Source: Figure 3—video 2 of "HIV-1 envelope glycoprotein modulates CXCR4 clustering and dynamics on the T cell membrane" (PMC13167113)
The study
The authors use single-particle tracking in TIRF microscopy, which lights only about the lowest 90 nm of the cell next to the glass, to study how CXCR4 is arranged and moves on human T cells exposed to HIV-1 envelope proteins.

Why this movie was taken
It is the Env(-) condition in a set of three: fibronectin alone, virus-like particles without HIV-1 envelope, and virus-like particles carrying it. The cell is a live Jurkat T cell that has CD4 but lacks its own CXCR4, transiently transfected with CXCR4-AcGFP (green), on a coverslip coated with fibronectin plus Env(-) particles. The virus-like particles are not described as labelled in this experiment. The caption also says "steady state (FN)", probably carried over from the untreated movie. Single panel, 37 °C, acquired and displayed at 10.2 frames/s; scale bar 3 µm. No clock is printed.

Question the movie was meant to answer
How are CXCR4 particles distributed, how bright are they and how do they move at the cell membrane in the presence of particles lacking Env?

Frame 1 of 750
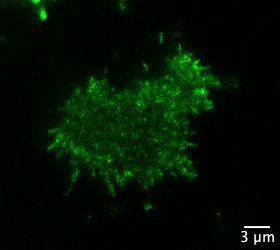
The Jurkat T cell is gripping the coated glass, probably through integrins bound to fibronectin, and has flattened into a footprint about 22 µm long that displays CXCR4-AcGFP on its lower membrane. CXCR4 is a seven-pass chemokine receptor that normally senses CXCL12 and signals through Gi to steer migration. In other work it moves laterally as monomers, dimers and small nanoclusters, with actin helping to shape that motion (PMC9315926). HIV-1 borrows it: Env binds CD4 first, then the co-receptor. The particles here lack Env, so this cell tests whether adhesion and particle contact alone alter receptor grouping or mobility; the particles themselves cannot be seen.

At the start, the cell carries CXCR4 across the whole contact as fine, dim puncta over a diffuse background, so many receptors probably lie too close together to resolve. The receptor has not gathered into one large cap. Signal is stronger along the ragged margin and in one lobe, where spiky protrusions hold receptor-bearing membrane on the glass, and weaker in the centre. That could reflect more receptor at the edge, folded membrane, or closer apposition within the TIRF field. Isolated spots beyond the edge may be protrusion tips or shed membrane. Mobility cannot be judged from one frame.

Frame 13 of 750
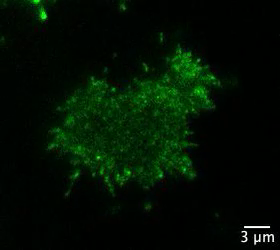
The Jurkat cell holds its adhesion still while CXCR4 probably shuffles within the membrane. Over about 1.2 s the footprint and nearly all the spiky protrusions stay in place, including the two long ones on the lower margin, so adhesion and cortical actin are not visibly remodelling the contact. Inside that outline, the interior puncta change part of their pattern at every step: its correlation with itself falls to about 0.5 after 0.2 s and 0.3 after 1 s. Camera noise and AcGFP blinking probably cause much of the first drop. In similar Jurkat cells on fibronectin, tracked CXCR4 has a median diffusion coefficient near 0.02 µm²/s (PMC11383527), so a receptor would wander only about 0.13 µm in 0.2 s and 0.3 µm in 1 s. The slower loss fits such diffusion, although crowding prevents following single spots with confidence. The rim pattern changes far less, because spikes and folds give it standing structure.

CXCR4 shows no net gathering into larger, lasting clusters. The compact bright patch in the lobe rises, then dips slightly. An isolated spot off the cell loses about a sixth of its signal while the cell loses about 3%, so small movements relative to the glass are likelier than bleaching.

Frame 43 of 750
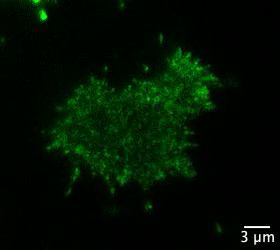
CXCR4 keeps shuffling inside a contact that the T cell holds nearly steady. Over about 2.9 s most of the margin and the rooted protrusions barely move, while the fine interior puncta rearrange. The exception is the lobe's foremost spike, which shortens by about 0.3 µm, either pulling back or lifting from the glass. At the tracked diffusion rate, a free receptor would wander about 0.5 µm in that time, yet the broad pattern of brighter rim and dimmer centre survives. Individual receptors therefore probably turn over within these zones, whose brightness is set by membrane shape, closeness to the glass or local confinement.

No lasting cluster forms. Two compact spots along the lower margin have lost their sharpness, which could mean receptor dispersal, blinking or membrane lifting slightly. The lobe patch rises and falls but remains prominent. Away from the cell, a faint receptor-bearing object shifts by roughly 1.6 µm and brightens, probably a loose or tethered membrane fragment nearing the glass.

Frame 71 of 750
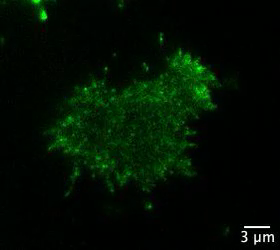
The T cell's lobe gains signal in two patches, most simply because its membrane is pressing closer to the glass or folding there. Over the last second or so of this 2.7 s, a patch on the lobe's outer edge strengthens by about a third, at a place that was already bright in the opening frames, and the main patch beside it also brightens. Bleaching alone would not brighten one region while the interior dims slightly. Local CXCR4 accumulation remains possible, but each patch is about a micron across, much broader than a single nanocluster, and the gain is too recent to call lasting.

Elsewhere, CXCR4 still reshuffles as fine puncta, and most spiky protrusions stay rooted, so adhesion is not visibly reorganising. On the margin opposite the lobe, one spot strengthens steadily over the first second or so and holds, probably another small fold. The detached receptor-bearing object drifts almost 1 µm and fades, which fits a loose membrane fragment moving away from the glass.

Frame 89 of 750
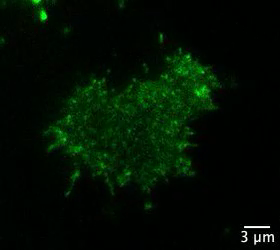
The T cell keeps its contact nearly fixed while the two bright zones in its lobe part ways. Over about 1.8 s the outer patch shrinks to a small spot, losing most of its recent gain, whereas the main patch holds its strength. Membrane flexing toward and away from the glass could do this in place, without CXCR4 being recruited or lost, though small receptor groups dispersing would look similar.

The pointed end opposite the lobe flickers in the same way. Signal where two protrusions join the cell rises and falls. On one side a sharp spot fades within about a second, then returns at the same site by the end. On the other side a compact patch brightens over the last 0.6 s. A spot that vanishes and comes back in one place fits membrane lifting and resettling better than receptors gathering afresh by diffusion. Elsewhere the fine puncta reshuffle as before, with no sign of lasting, cell-wide clustering.

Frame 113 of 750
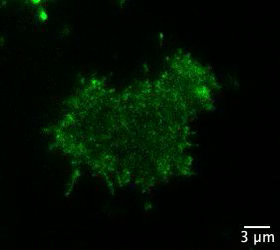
The T cell keeps CXCR4 dispersed across a steady contact, and the feature that endures is the micron-wide patch in the lobe. That patch varies in strength over these 2.4 s but stays in place, as it has for about 11 s. At the tracked diffusion rate, free receptors would wander roughly 0.9 µm in that time, enough to blur it. A standing membrane fold, closer contact with the glass or local trapping of receptors is therefore more likely than a chance crowd of freely moving CXCR4.

At the pointed end, the forked signal at the base of the two protrusions breaks up and the lower protrusion loses nearly half its signal. The patches on either side do the opposite: both are bright by about 1 s, and one holds to the end while the other spreads and weakens. Signal thus moves between neighbouring stretches of edge, as small membrane movements would do. Along the lower margin, a few diffuse patches stand out somewhat more against the dim interior, but they contain shifting puncta rather than compact clusters. On the upper margin, a spot flickers among neighbouring spikes.

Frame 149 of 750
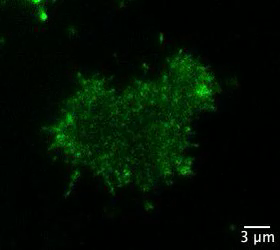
The T cell keeps most CXCR4 finely dispersed and mobile, while its margin becomes more prominent relative to the centre. At the pointed end, signal strengthens from about halfway through these 3.5 s and the lower protrusion partly reappears. Because this returns to the site that faded earlier, repeated settling of membrane onto the glass is likelier than fresh receptor clustering. Opposite, the corner below the lobe brightens over the last second or so, regaining a strength it had in the opening seconds.

Since the start the centre has lost about a fifth of its signal and the rim about a tenth. The centre may be lifting slightly. Alternatively, illumination bleaches the whole contact while receptors from the unlit upper membrane replenish the edge. At the tracked diffusion rate they could penetrate only about 1.1 µm over the 14.5 s so far, about the width of the rim.

On the upper margin, the bright spot fades within about 0.6 s, but the same stretch brightens again for roughly 1.5 s before dispersing. Beads on a nearby protrusion then shine for about a second and weaken. The lobe patch persists.

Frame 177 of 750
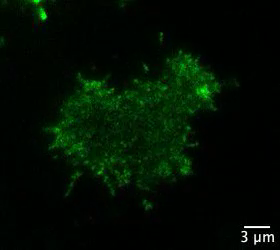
The T cell's margin is the most active part of the contact, probably because its membrane flexes or makes small actin-driven ruffles there while integrin adhesion holds the footprint. On the upper margin away from the lobe, a short finger of CXCR4-bearing membrane becomes distinct within half a second, then brightens about a second later. By the end its signal has weakened, and a brighter band joins the bases of two neighbouring spikes. A change of shape in one small stretch of edge suggests membrane folding or settling onto the glass more than receptor clustering, although local receptor accumulation could add to it.

The pointed end loses its strongest patch, another sign that brightness there is transient. The corner below the lobe, however, has stayed bright for about 3 s, so the lobe patch is no longer the only persistent feature. Across the interior, CXCR4 remains as shifting fine puncta, with no visible response spreading through the cell.

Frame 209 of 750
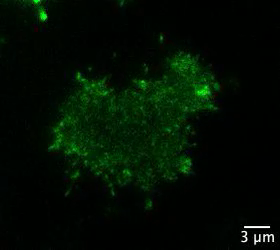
The T cell maintains a few micron-scale receptor-bearing zones at its edge while most CXCR4 stays dispersed as shifting puncta. Over these 3.1 s the lobe patch persists, as it has for about 20 s, and the corner below the lobe has now lasted about 6 s, ending as a rounded patch beside a dimmer surround. At the tracked diffusion rate, free receptors would wander about 0.7 µm in 6 s and 1.3 µm in 20 s, so these zones probably reflect stable folds, close contact with the glass or local trapping. Either way, CXCR4 can look regionally concentrated without Env.

Elsewhere the margin keeps flexing. The band joining two spikes breaks up over about 2 s, and the upper protrusion at the pointed end fades. A smaller patch on the lower margin, already faintly present, becomes compact within the first second and stays. On the upper margin near the notch, a bead brightens from midway; as it dims, the edge about 0.7 µm nearer the lobe brightens and enlarges. That shift could be one small fold rolling along the edge, although two separate settlings would look alike.

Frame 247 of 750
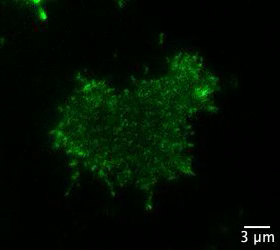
The T cell keeps remodelling small stretches of its edge while CXCR4 remains finely dispersed, which again fits membrane flexing better than lasting receptor clustering. Over these 3.7 s, a protrusion on the lower margin gains a visible shaft within about 0.8 s, joining the cell to what had looked like a separate spot. That spot is therefore probably a protrusion tip rather than shed membrane; the shaft most likely settled into the TIRF field, since such quick appearance needs no new growth. The lobe's foremost edge, by contrast, has gradually drawn back or lifted, by about 0.9 µm since the start.

Between the lobe and the corner below it, short receptor-bearing spikes become clearer, one brightening briefly at its base, perhaps through local actin-driven ruffling or closer contact. The corner patch persists but flattens and weakens, favouring changing membrane shape over a fixed receptor cluster. The enlarged bead on the upper margin loses its sharpness within about a second and is gone by about 3 s, so it was transient. The lobe patch endures, though it ends more streaked and diffuse.

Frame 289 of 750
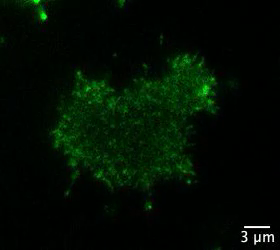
The T cell's edge keeps flexing while the lobe patch outlasts every other bright CXCR4 zone, now about 28 s. Over these 4.1 s that patch tightens from streaks into a compact spot by about 2 s, then spreads slightly along the lobe's outer side. Such reshaping suits a membrane fold or shifting glass contact better than a rigid receptor cluster, though local trapping remains possible.

Between the notch and the lobe, a band on the upper margin brightens within about 0.8 s at the place where the bead had dispersed, then fades by about 2 s. Return to the same site points to repeated settling or ruffling there. The corner patch breaks into scattered puncta after about 11 s, so it was long-lived but not stable.

The lower protrusion's shaft fades to a trace within about 2 s while its tip stays in place, probably lifting from the glass while the tip remains anchored. Most interior CXCR4 still shows only shifting puncta, but one faint pair of puncta stays near the same site for much of the interval, perhaps a confined receptor group. There is no cell-wide clustering.

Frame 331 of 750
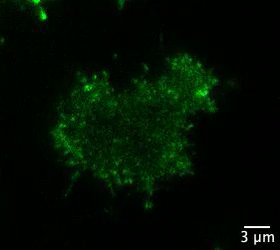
The T cell now shows a compact CXCR4-rich spot just inside the upper margin away from the lobe, probably a small fold or receptor group that repeatedly nears the glass. It brightens by about 1.4 s, peaks near 2.2 s, loses a quarter of its signal within 0.8 s, then strengthens again at essentially the same site by 4.1 s. In other T cells, membrane tips near glass move by roughly 67 nm within a second (PMC4361759). If the TIRF field decays over about 90 nm, a 60 nm approach would nearly double the signal without recruiting any receptor. An endocytic structure or a trapped receptor cluster beneath the membrane could look similar. Farther inside the contact, nearer the notch, a second spot shines for about 2 s and fades, so it was transient.

The lower protrusion's shaft becomes visible again while its tip stays in place, supporting repeated lifting and settling rather than regrowth. The lobe patch weakens midway but recovers, having lasted about 32 s. The centre has now lost about 31% of its signal and the rim about 18%, consistent with bleaching or lifting, and its CXCR4 remains as fine, mostly shifting puncta. The linear streak at the pointed end is clear only at the finish, too late to interpret.

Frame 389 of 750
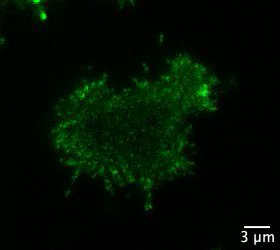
The T cell reshapes the CXCR4-rich spot inside its upper margin into a curved band, which makes a membrane ridge or small ruffle likelier than the endocytic structure or single trapped cluster I allowed for. The spot brightens, then stretches to nearly 3 µm along the edge by about 1.9 s, becomes beaded over the next 2 s, tightens again near 4.7 s, then ends as streaks. At the tracked diffusion rate, receptors would wander only about 0.4 µm in 1.9 s, so membrane already carrying CXCR4 probably settled toward the glass along that stretch.

Short radial spikes along the lower margin become clearer from about 2 s and remain, perhaps actin-supported folds. The pointed end's streak breaks up, so it was transient. The lobe patch still persists, now about 38 s.

The centre ends darker against a better-defined rim, through lifting or bleaching that the edge partly offsets. CXCR4 there still appears as shifting puncta, without large clusters.

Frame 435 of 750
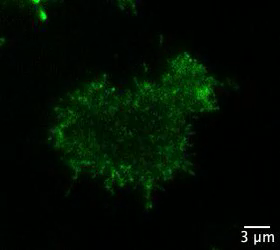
The T cell lets the ridge on its upper margin flatten or lift while another CXCR4-rich zone forms at the pointed end, so membrane settling shifts between sites on an otherwise fixed contact. The ridge's streaks weaken within about 0.8 s, shrink briefly to a spot and end as scattered puncta by about 4.5 s. That reversal, some 10 s after the spot first brightened, weakens the case for stable receptor trapping there. At the pointed end, signal concentrates from about 1.5 s and remains for 3 s, changing from a spot or two to a band along the edge. Matching times do not show that receptors moved from one site to the other.

A small sharp spot appears beside the notch from about 3 s and is still there at the end, perhaps a spike tip touching the glass. The lobe patch endures, now about 42 s, but loosens into a broader area along the lobe's lower side. The slender lower protrusion stays visible along its old path, only somewhat dimmer, so it has not withdrawn. Interior CXCR4 forms mostly shifting puncta. A brighter group on the lower margin is distinct only at the end, too late to interpret.

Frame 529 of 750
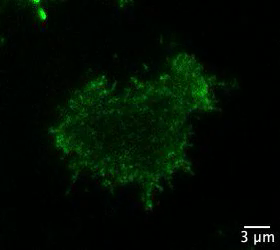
The T cell keeps lifting and settling membrane at the same few edge sites, so the edge pattern probably depends on underlying structure, perhaps local adhesions or cortical actin, more than on chance receptor clusters. On the upper margin, the ridge that had broken into puncta returns as a curved, loop-like band within about 1.6 s. It then varies as slanted streaks, weakening near 7.6 s and sharpening again by 9.2 s. Its earlier disappearance was therefore a pause, and recurrent folding fits better than one receptor cluster forming and dispersing.

The lobe shows the same behaviour. An outer arm of its bright patch curves round a dark pocket, where membrane is probably lifted, and the pocket closes by about 7 s. Above it a spike clears over about 6 s and then begins to dim. The pointed end loses its band and regains a patch in the last 2 s. The group on the lower margin proves real, lasting about 8 s before spreading out. The slender lower protrusion remains along its old path.

The lobe patch, now present for about 51 s, ends stretched along the outer edge. CXCR4 in the dim centre still shows fine, changing puncta.

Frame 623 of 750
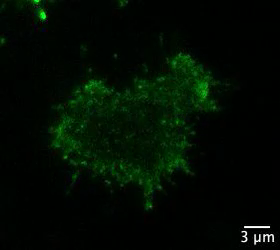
The T cell keeps its footprint but reshapes the upper-margin ridge from slanted streaks into a rounded tuft. The change occurs over about 3 s, and the tuft lasts another 6 s with small spikes coming and going on it. A fold relaxing and settling onto the glass would explain this, perhaps helped by local actin turnover. The spike outside the lobe fades within about 3 s, another reversible contact.

A sharp CXCR4 spot below the pointed end is distinct by 4.6 s and stays at nearly the same site to the end. A freely diffusing receptor would wander about 0.6 µm in that time, so this spot is probably a protrusion base, a tiny fold or a confined receptor group.

A second compact spot appears inside the contact, on the side below the lobe. It stays near one place for about 4 s, is lost within the brighter surround for about half a second, and a similar spot then stands 0.7 µm farther in, about 2.5 times as bright as its surroundings at its peak. It could be one particle that moved or two different ones; an immobile receptor nanocluster, an endocytic pit or a membrane contact are all possible.

The lobe patch narrows, dims and recovers, having lasted about 61 s. In the dim centre, puncta look sparser, probably because bleaching has thinned the fluorescent receptors.

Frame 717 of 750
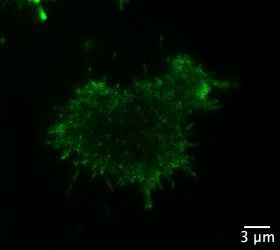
The T cell displays more of its fine protrusions on the glass while its footprint and dispersed CXCR4 pattern hold. The spike outside the lobe becomes clearer again from about 4.6 s along the path where it faded earlier, and stays so. Settling of existing receptor-bearing membrane therefore fits better than new outgrowth. A thin spike on the lower margin also gains a visible shaft, though it varies in strength.

The sharp spot below the pointed end stretches into a short finger within 1.6 s, then recurs as a slanted streak about a micron long. That shape favours the protrusion base or small fold I considered, over a confined receptor group. The compact spot inside the contact behaves differently: it stays round and within about 0.1 µm of one site throughout these 9 s, in which a free receptor would wander about 0.9 µm. It is therefore probably immobile, perhaps a receptor nanocluster held by actin or an endocytic pit. In similar cells on fibronectin alone, about 12% of CXCR4 particles are immobile (PMC11383527), so this does not imply a response to the particles.

The upper-margin tuft flattens by about 6 s and partly returns as streaks. The lobe patch tightens but endures, now about 70 s. Most other central puncta still change without accumulating.

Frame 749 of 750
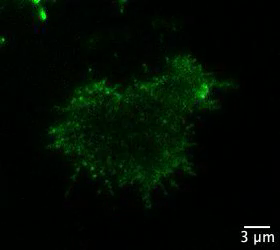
The T cell finishes the 73 s recording with most CXCR4 still dispersed and its edge still flexing over an almost fixed footprint. The slanted streak below the pointed end fades within about 2 s, after some 15 s of recurring there, which further favours a small fold or protrusion base over a stable receptor cluster. The pointed end itself finishes as short fingers. Between the notch and the lobe, a band forms along the upper margin within about 1 s and remains, while the loosened tuft reaches toward the notch as a beaded band only in the last frame. The tip of the thick lower protrusion, bright since the start, loses about 40% of its signal over 3 s, probably lifting, so even that anchor is not permanent.

The lobe patch lasts throughout, and the compact spot inside the contact has stayed at one site for about 13 s. Adhesion and Env-free particles are therefore compatible with one lasting receptor-rich zone, probably set by membrane shape or glass contact, and with an occasional immobile particle. Other interior CXCR4 shows fine, changing puncta. This condition gives no visible sign of cell-wide clustering, though small shifts in nanocluster size or diffusion would need the tracking data.

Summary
The T cell, probably held to fibronectin by integrins, keeps a footprint about 22 µm long for 73 s and displays CXCR4-AcGFP over its lower membrane. Most of the receptor appears as fine, dim puncta over a diffuse background. The interior pattern's correlation falls to about 0.5 in 0.2 s and 0.3 in 1 s, as lateral diffusion would produce, though blinking and noise contribute.

The edge flexes while the footprint area holds; only the lobe's foremost edge draws back or lifts by about 0.9 µm, in the first 24 s. Bright zones come and go: the corner below the lobe brightens for about 11 s (from about 14 s), and the upper-margin ridge forms near 30 s, breaks up by 42 s, then returns as a band and later a tuft. Protrusions fade and reappear along old paths. Membrane settling into the TIRF field explains this more simply than receptor clustering. One patch in the lobe lasts throughout, and one compact interior spot stays put for the last 13 s. The centre loses about 55% of its signal and the rim about 30%. No response spreads across the cell.

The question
The movie answers partly. Distribution is the clearest part: with Env-free particles, CXCR4 stays dispersed as puncta, denser or closer to the glass at the margin and in the lobe, without cell-wide clustering (frames 1, 247 and 749). For brightness, most puncta are dim; the brighter areas are mainly broad edge zones that probably reflect membrane shape (frames 89 and 435). Receptors per spot cannot be counted by eye. For movement, the puncta rearrange quickly (frames 1–43), which suggests mobility, but crowding prevents reliable single-particle tracking. At least one particle is immobile (frames 613–749), as about 12% are on fibronectin alone in similar cells (PMC11383527). Diffusion rates, nanocluster size and any particle effect need tracking of many cells.

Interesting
1. The lobe patch persists for 73 s and keeps nearly its original signal while the centre loses over half. Receptors permanently trapped there should have bleached, so exchange through a fold or close contact, with fresh receptor arriving, seems likelier; slow accumulation is also possible. At the tracked 0.02 µm²/s (PMC11383527), a free receptor would wander about 2.4 µm in that time. I am confident it persists, not of the cause. A membrane dye imaged beside CXCR4, with local photobleaching, would separate membrane shape from trapping.

2. Protrusions repeatedly vanish and return along the same paths; one lower spot proved to be a protrusion tip when its shaft appeared (frames 1 and 247), and a spike outside the lobe cleared twice. T-cell membrane tips near glass are known to fluctuate by about 67 nm within a second (PMC4361759), enough to switch TIRF signal on and off. I am fairly confident about lifting, less about anchoring, since that tip also dims at the end. Interference reflection microscopy with actin and integrin markers would test this.

3. The centre dims more than the rim. Two isolated spots beyond the upper edge lose half to three quarters of their signal, so bleaching may account for the centre, with the rim refilled from the unlit upper membrane. The centre also dims more than the rim in the companion fibronectin-only and Env-bearing movies, so it is unlikely to be a response to these particles. Confidence is moderate; central lifting remains possible. Intermittent illumination and a membrane dye would distinguish them.

